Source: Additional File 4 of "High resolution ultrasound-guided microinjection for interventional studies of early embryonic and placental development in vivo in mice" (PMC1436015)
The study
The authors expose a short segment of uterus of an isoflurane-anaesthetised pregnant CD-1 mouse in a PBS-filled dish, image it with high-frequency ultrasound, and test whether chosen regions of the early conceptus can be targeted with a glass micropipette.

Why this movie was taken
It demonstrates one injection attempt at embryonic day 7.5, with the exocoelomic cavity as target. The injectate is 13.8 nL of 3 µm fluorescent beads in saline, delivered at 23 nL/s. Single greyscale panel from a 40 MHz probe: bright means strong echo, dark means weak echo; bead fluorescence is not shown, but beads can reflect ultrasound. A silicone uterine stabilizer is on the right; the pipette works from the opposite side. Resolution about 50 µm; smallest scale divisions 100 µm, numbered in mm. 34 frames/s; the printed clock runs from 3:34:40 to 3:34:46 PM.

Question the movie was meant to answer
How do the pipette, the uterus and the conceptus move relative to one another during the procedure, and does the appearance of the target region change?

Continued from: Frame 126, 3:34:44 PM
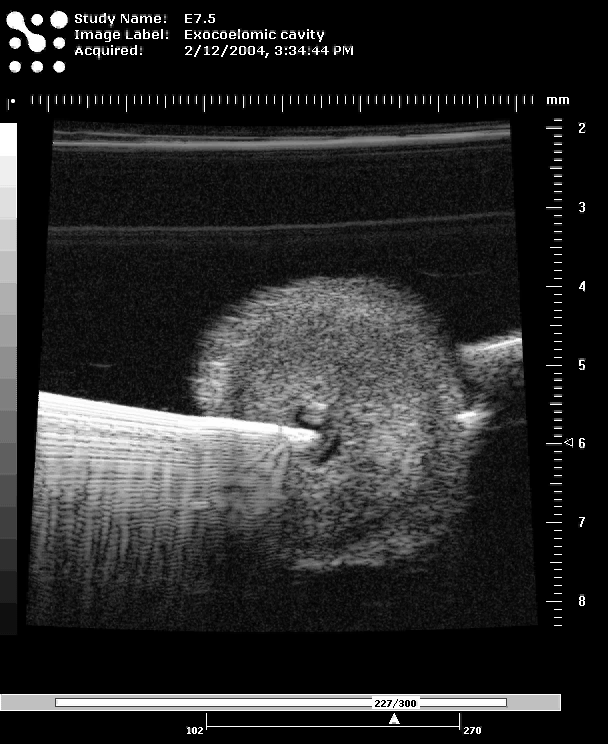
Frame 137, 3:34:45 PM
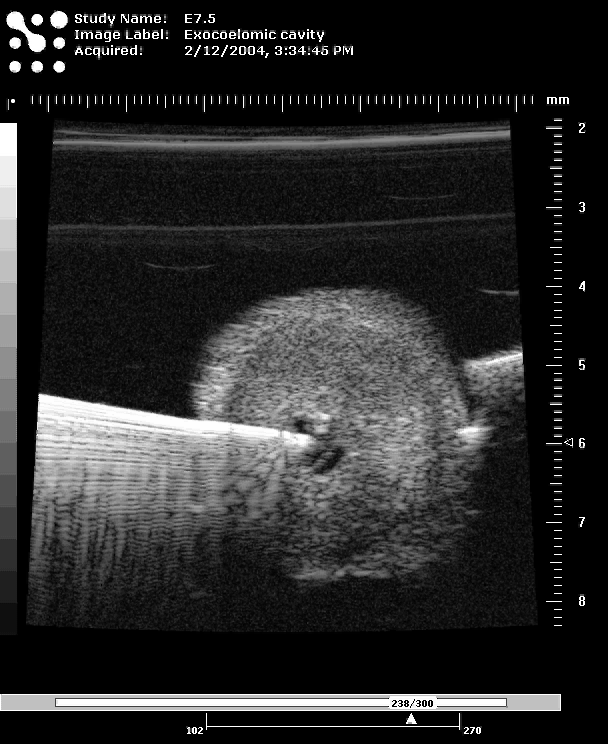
The uterus and its support are recoiling from the second lift, and the conceptus is sliding down around the pipette. Over about 0.3 s the stabilizer and the wall against it sink roughly 0.2 mm and the upper uterine wall 0.1–0.15 mm, mostly in the first half before slowing. This repeats the first cycle's decelerating fall, as passive recoil at the end of a maternal expiration would, though her chest remains out of view.

The pipette tip drops only about 0.05 mm, so tissue slips past it and deeper fluid comes out from under the glass. The upper pocket shrinks against the shaft while the lower space broadens and separates from the tip. A thin echogenic strip now persists inside that space, running obliquely, against the slope of the shaft's reverberation lines. It may therefore be a membrane or the embryo's edge, like the strip seen at the start, rather than reverberation or beads.

The cavity's overall depth is unchanged, with no collapse or spreading bead cloud; delivery remains unproven.

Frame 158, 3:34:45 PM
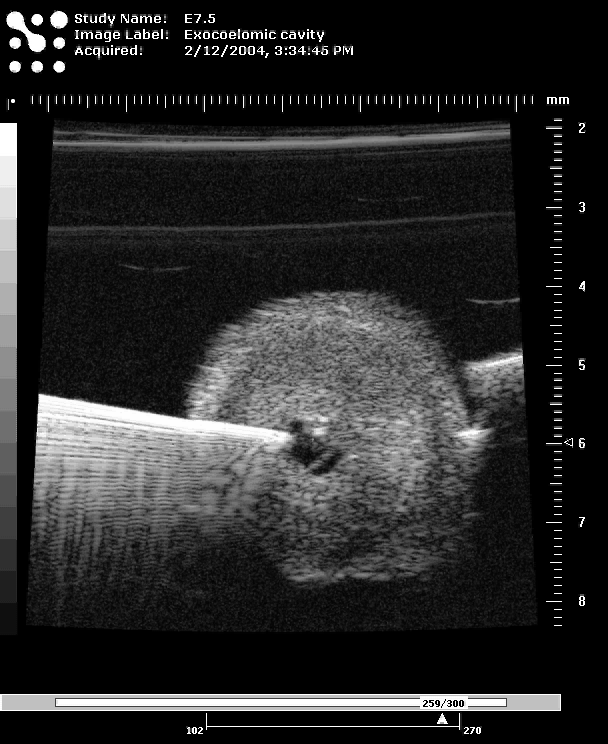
The pipette is probably being withdrawn from the conceptus, and the cavity stays open as the glass leaves. The bright tip retreats about 0.2-0.3 mm toward its entry side, mostly within the first 0.3 s, then pauses at or near the cavity's near wall. The near uterine wall and upper pocket follow by only 0.05-0.1 mm while the stabilized wall holds still, so decidua is dragged slightly and then slips along the shaft. The shaft stays strongly echogenic up to its end, which favours real retreat over loss of beam alignment, though a small plane change remains possible.

Echo-poor fluid now joins the upper pocket to the lower space, over nearly the same overall depth. This supports the earlier view that the tip lay inside the cavity, dividing it and masking part of it. The oblique strip remains without the tip beside it, so a membrane or embryonic edge is more likely. The echo beside the pocket moves with the tissue, as attached material would. No bead cloud is left behind, so delivery remains unproven.

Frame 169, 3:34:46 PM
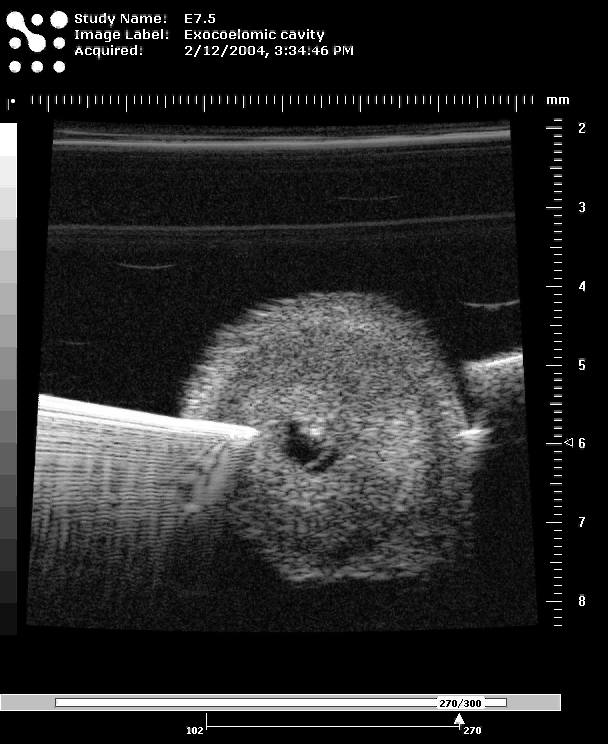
The pipette leaves the conceptus and retreats into decidua, while the cavity stays open. The shaft withdraws roughly 0.4 mm in a little under 0.2 s and then stops, with its tip about 0.3 mm short of the cavity. The near uterine wall is drawn about 0.1 mm after it and springs back by about half once the glass stops, while the stabilized wall holds still. The decidua therefore stretches elastically, then slips along the glass. Tissue speckle now separates tip from fluid, and echoes along the shaft travel with the tip, so the withdrawal is real.

No echo-poor track remains between them, so the compliant decidua has probably closed behind the tip, though a channel narrower than 50 µm would escape detection. The cavity keeps nearly its previous size, with no sign of a large leak. The oblique strip and the bright echo at the upper edge remain without the glass. Both were already present before the tip entered, so they are probably membrane, embryonic edge or other tissue rather than beads. In the study's companion injection into the amniotic cavity, bead echoes filled much of the fluid and stayed after withdrawal; here the fluid remains dark. The target thus survives puncture without visible collapse, but bead delivery remains unproven.

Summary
The E7.5 conceptus is a small fluid space held in thick, compliant decidua, so forces on the uterus reach it through that tissue. At 3:34:40 the pipette rested at the cavity's edge. By 3:34:41 it was driven about 0.7 mm inward, across the fluid to the far wall, while the near uterine wall moved less than 0.1 mm. It was then pulled back about 0.6 mm by early 3:34:42, dragging the near wall and cavity 0.2–0.3 mm with it. The glass returned almost to its starting place, but with its tip now within the cavity.

At 3:34:42 and 3:34:44 uterus and stabilizer rose together by about 0.3–0.4 mm, then sank, probably with maternal breaths. The decidua bent the fine glass and slipped past it. From 3:34:45 the pipette withdrew in two steps of about 0.3 and 0.4 mm. At 3:34:46 its tip lay in decidua, and the cavity remained open with no visible track. The early grey was mostly masking by the glass; bead delivery was never established.

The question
The movie answers the motion part clearly. The stabilized wall stays fixed sideways but is lifted with its support (157/300, 222/300). The near wall beside the shaft shifts about 0.45 mm toward the pipette between 102/300 and 270/300, and the cavity about 0.2 mm at its deep side and 0.4 mm near the shaft, so the tissue shears. Most of that shift accompanies the pipette's first pull-back, not a spontaneous movement: while the glass was still at the start, the tissue was still too.

The target's appearance does change. One dark space (102) becomes a pocket and crescent divided by the pipette (136, 157, 222), then one space again (270), slightly smaller and shallower in this plane. These changes fit masking, sliding and shape change. In the companion amniotic injection, echoes filled the fluid after the pull-back and stayed there, cutting the dark area by more than half; nothing comparable happens here. So injection, and the cavity's identity as exocoelom, remain unproven. Beads outside the plane, or too few to see, are not excluded.

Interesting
1. A thrust and pull-back seats the tip. The glass ends within 0.1 mm of where it began, yet the near wall and the tissue above the cavity lie about 0.2–0.25 mm farther along it. Probably a resistant layer was held ahead of the tip until the thrust pierced it, and friction then drew tissue back with the glass. The companion amniotic injection shows the same manoeuvre, with beads appearing only after the pull-back. I am sure of the displacements, less of the cause. Repeating it with measured tip force and speckle tracking, with and without a uterine relaxant, would test it.

2. The cavity stays open after puncture and no track is visible. Decidua may close behind glass and limit leakage. Confidence is moderate, since a channel under 50 µm or slow leakage would escape detection. Tracer dye, later volume scans and serial histology would test this.

3. A thin oblique strip lies within the fluid at the start and again after withdrawal, so the pipette did not create it. It could be amnion, another membrane or the embryo's edge, meaning the target might contain two compartments. Confidence in its identity is low. Three-dimensional ultrasound matched to sections, with bead fluorescence on each side, would resolve it.

